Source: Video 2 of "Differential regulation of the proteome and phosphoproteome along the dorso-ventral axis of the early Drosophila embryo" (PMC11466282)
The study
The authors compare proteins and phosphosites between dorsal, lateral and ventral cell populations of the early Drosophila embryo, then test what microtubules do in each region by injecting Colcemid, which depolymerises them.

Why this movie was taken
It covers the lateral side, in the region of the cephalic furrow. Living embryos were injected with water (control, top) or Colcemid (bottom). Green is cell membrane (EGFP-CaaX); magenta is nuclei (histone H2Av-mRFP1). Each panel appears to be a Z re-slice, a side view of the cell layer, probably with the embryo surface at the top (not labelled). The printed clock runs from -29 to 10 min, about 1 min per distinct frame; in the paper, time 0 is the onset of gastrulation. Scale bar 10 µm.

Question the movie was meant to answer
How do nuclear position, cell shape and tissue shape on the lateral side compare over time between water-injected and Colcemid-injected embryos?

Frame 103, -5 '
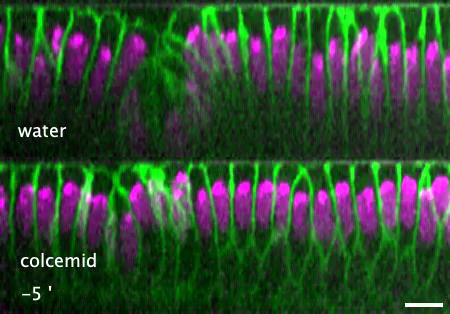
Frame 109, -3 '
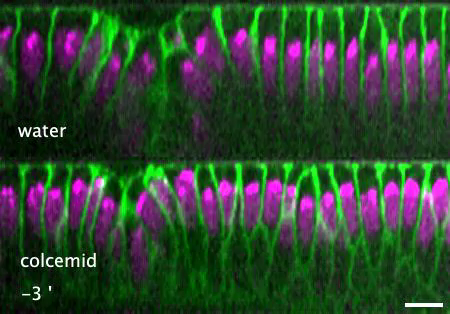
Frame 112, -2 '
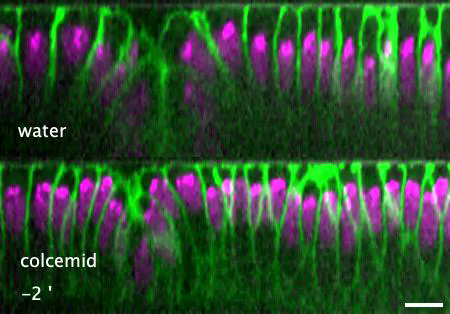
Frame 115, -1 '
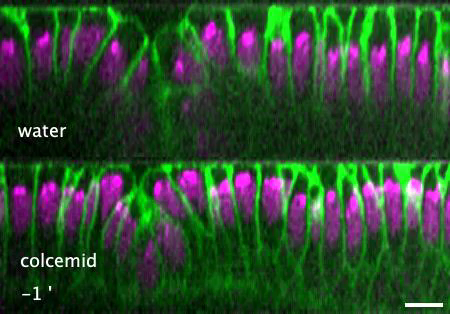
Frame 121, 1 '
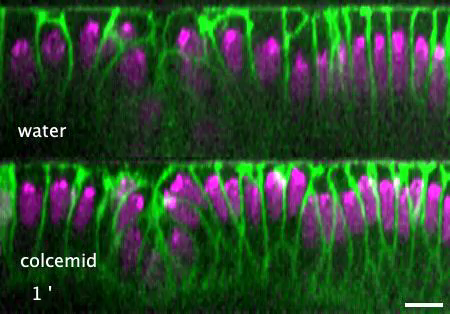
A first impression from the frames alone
The Colcemid secondary fold seems marked by low nuclei about 9-10 min before its notch opens, with no mitosis visible. Seen: by -6 to -4 min, two or three nuclei here sit about 3 µm lower than those on either side. A low group stays at a similar distance from the main fold as the sheet drifts, becomes a V by 2-3 min and lies under a clear notch at 5-6 min. No rounded or condensed cell is seen there beforehand. Inference: this resembles the nuclear sinking that precedes the main fold, so the second fold may start from local pulling or an early buckle, before mitotic crowding. Known: ectopic folds near this furrow are linked to mitotic domain expansion, which does not fit a site visible this early. Identity of individual cells between sections is not secure.

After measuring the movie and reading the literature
Low nuclei sit where a later fold opens
In one drug-treated fly embryo, two neighbouring cell nuclei drop 2-3 µm about ten minutes before an extra fold opens at the same place, but the water-injected embryo also folds there and most other low nuclei in drug-treated tissue are not followed by a fold while filmed.

The tests this claim needs, 3D tracking in several Colcemid and control embryos and a myosin marker, cannot be run on this file. The count is one lateral fold in one embryo.

When the cell sheet behind the cephalic furrow buckles a second time, do nuclei show the place in advance? In the Colcemid embryo, two neighbouring nuclei about 75-86 µm along the section sink 2-3 µm between -10 and -3 min, while those just outside stay level. Their excess over local neighbours passes 1.5 µm at -7 min. A notch opens at the same image position, over 1 µm deep by 2-4 min and about 5 µm at 6 min. The dip, the lead of about ten minutes and the absence of visible mitosis in this section are seen. The distance to the main cleft is not steady: it falls from about 53 to 38 µm. Cell identities hold to -2 min, then are lost.

Several results weaken the meaning. The water embryo opens a notch at the same image position at 5-8 min, beside rounded dividing cells, so the second fold is not a Colcemid effect. At -4 min, 4 of 12 lateral nuclei are low and only two flank the later notch; chance alone would give that pair in about 9% of cases, judged after the fact. In the dorsal Colcemid movie, about 7 sites carry low nuclei; one opened a 2.6 µm notch at the last time point and one a brief dip under 2 µm. Low nuclei therefore predict folds poorly, though that one dorsal site leaves the idea open.

The best account is an ordinary extra fold whose first weak deformation shows early; chance scatter is the main rival. Cells on the main-fold side drift faster than those beyond the site before any mitosis is seen. That fits compression, but no strain peak marks the site and motion out of the section could mimic it. Cause is untested. Local pulling remains possible: the low nucleus lies under a broad apical arch, as at the main fold, but similar arches occur elsewhere.

The source paper reports a delayed furrow and apical nuclei; its lateral figure stops before the notch. Extra folds there are known: 28 of 36 wild-type embryos have one, and 3 of 13 string mutants, lacking these mitoses, form a posterior one. The reader's supposed conflict with the literature is therefore weaker than stated. What I did not find in print is early nuclear sinking at such a site.

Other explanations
1. Chance nuclear scatter after microtubule loss, about 30%. For: 25-36% of lateral Colcemid nuclei (-7 to 0') are >1.5 µm below local neighbours, and 20-37% dorsally over the same interval; most dorsal low sites get no notch; ventral Colcemid nuclei are reported as more random. Against: an adjacent pair lies exactly at the later notch (9% by chance); one dorsal site also preceded a late notch.
2. Local active pulling like the main fold, about 10%. For: low nucleus under a wide apical arch at -6 to -4', like the main-fold cell at -7'. Against: no myosin marker; such arches also appear in water cells away from folds; main-fold nuclei sink 6 µm or more.
3. Mitotic cells just outside the section start the dip, about 7%. For: water mitoses appear from about 2' beside its notch; cells out of plane are unseen. Against: the dip is present at -7', about 9 min before any water mitosis seen and 13 or more before any Colcemid one.
4. Section change brings deeper cells into view, about 3% for the early dip (smooth tracks -15 to -2'), but likely for the change at -2/-1'.

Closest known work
Nearest: PMC12527948 (opened). Extra folds near the cephalic furrow form in 28/36 wild-type embryos, 71.4% of those with a posterior one. In stg homozygotes, which lack mitotic domains, 3/13 still form one, all posterior, with a normal cephalic furrow. Same: place, and a posterior fold possible without mitosis. Differs: no Colcemid; no nuclear depth in the passages read; it states that mitotic expansion always precedes ectopic folding in its mutants. Left as new: only the early low nuclei at such a site, in one embryo.
PMC12527943 (opened): head-trunk buckling after furrow loss; in stg with btd knock-down, reduced late buckling (class I, n = 7) or a complete lack (class II, n = 5). Cells starting buckling move in abruptly. Differs: furrow absent, no Colcemid; an abrupt start does not fit slow sinking, which counts against my reading.
PMC11466282 (source; opened): Colcemid disturbs nuclear position; no second fold reported.
PMC8675927 (title and abstract opening only): model of dorsal folds; different fold.

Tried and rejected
Kymographs of nuclear top and centroid: overview only; on-screen text and crowding contaminate deep rows. Constant 43-46 µm distance: rejected for the surface cleft (53 to 38 µm). Colcemid-specific fold: rejected, water forms one too. Local strain peak at the site: not found. Surface tracing in a check fails at some main-fold times (20-25 µm values or wrong x); those were not used. A check gave dorsal dips of 4-12 µm at 15-37 µm late on; after smoothing, the one at 37 µm shrank to 1.6 and those at 14-16 µm (4.2, 8') and 23-24 µm (8.4, 10') lasted one time point and match no notch visible in the pictures, so they are taken as tracing failures. My earlier statement that no dorsal site opened was too strong: one did at 10'. Matched early dip in water: a nucleus near 83-84 µm is +2.1 to +4.2 at -6 to -4', but depths vary widely and its track is lost by -3', so no claim.

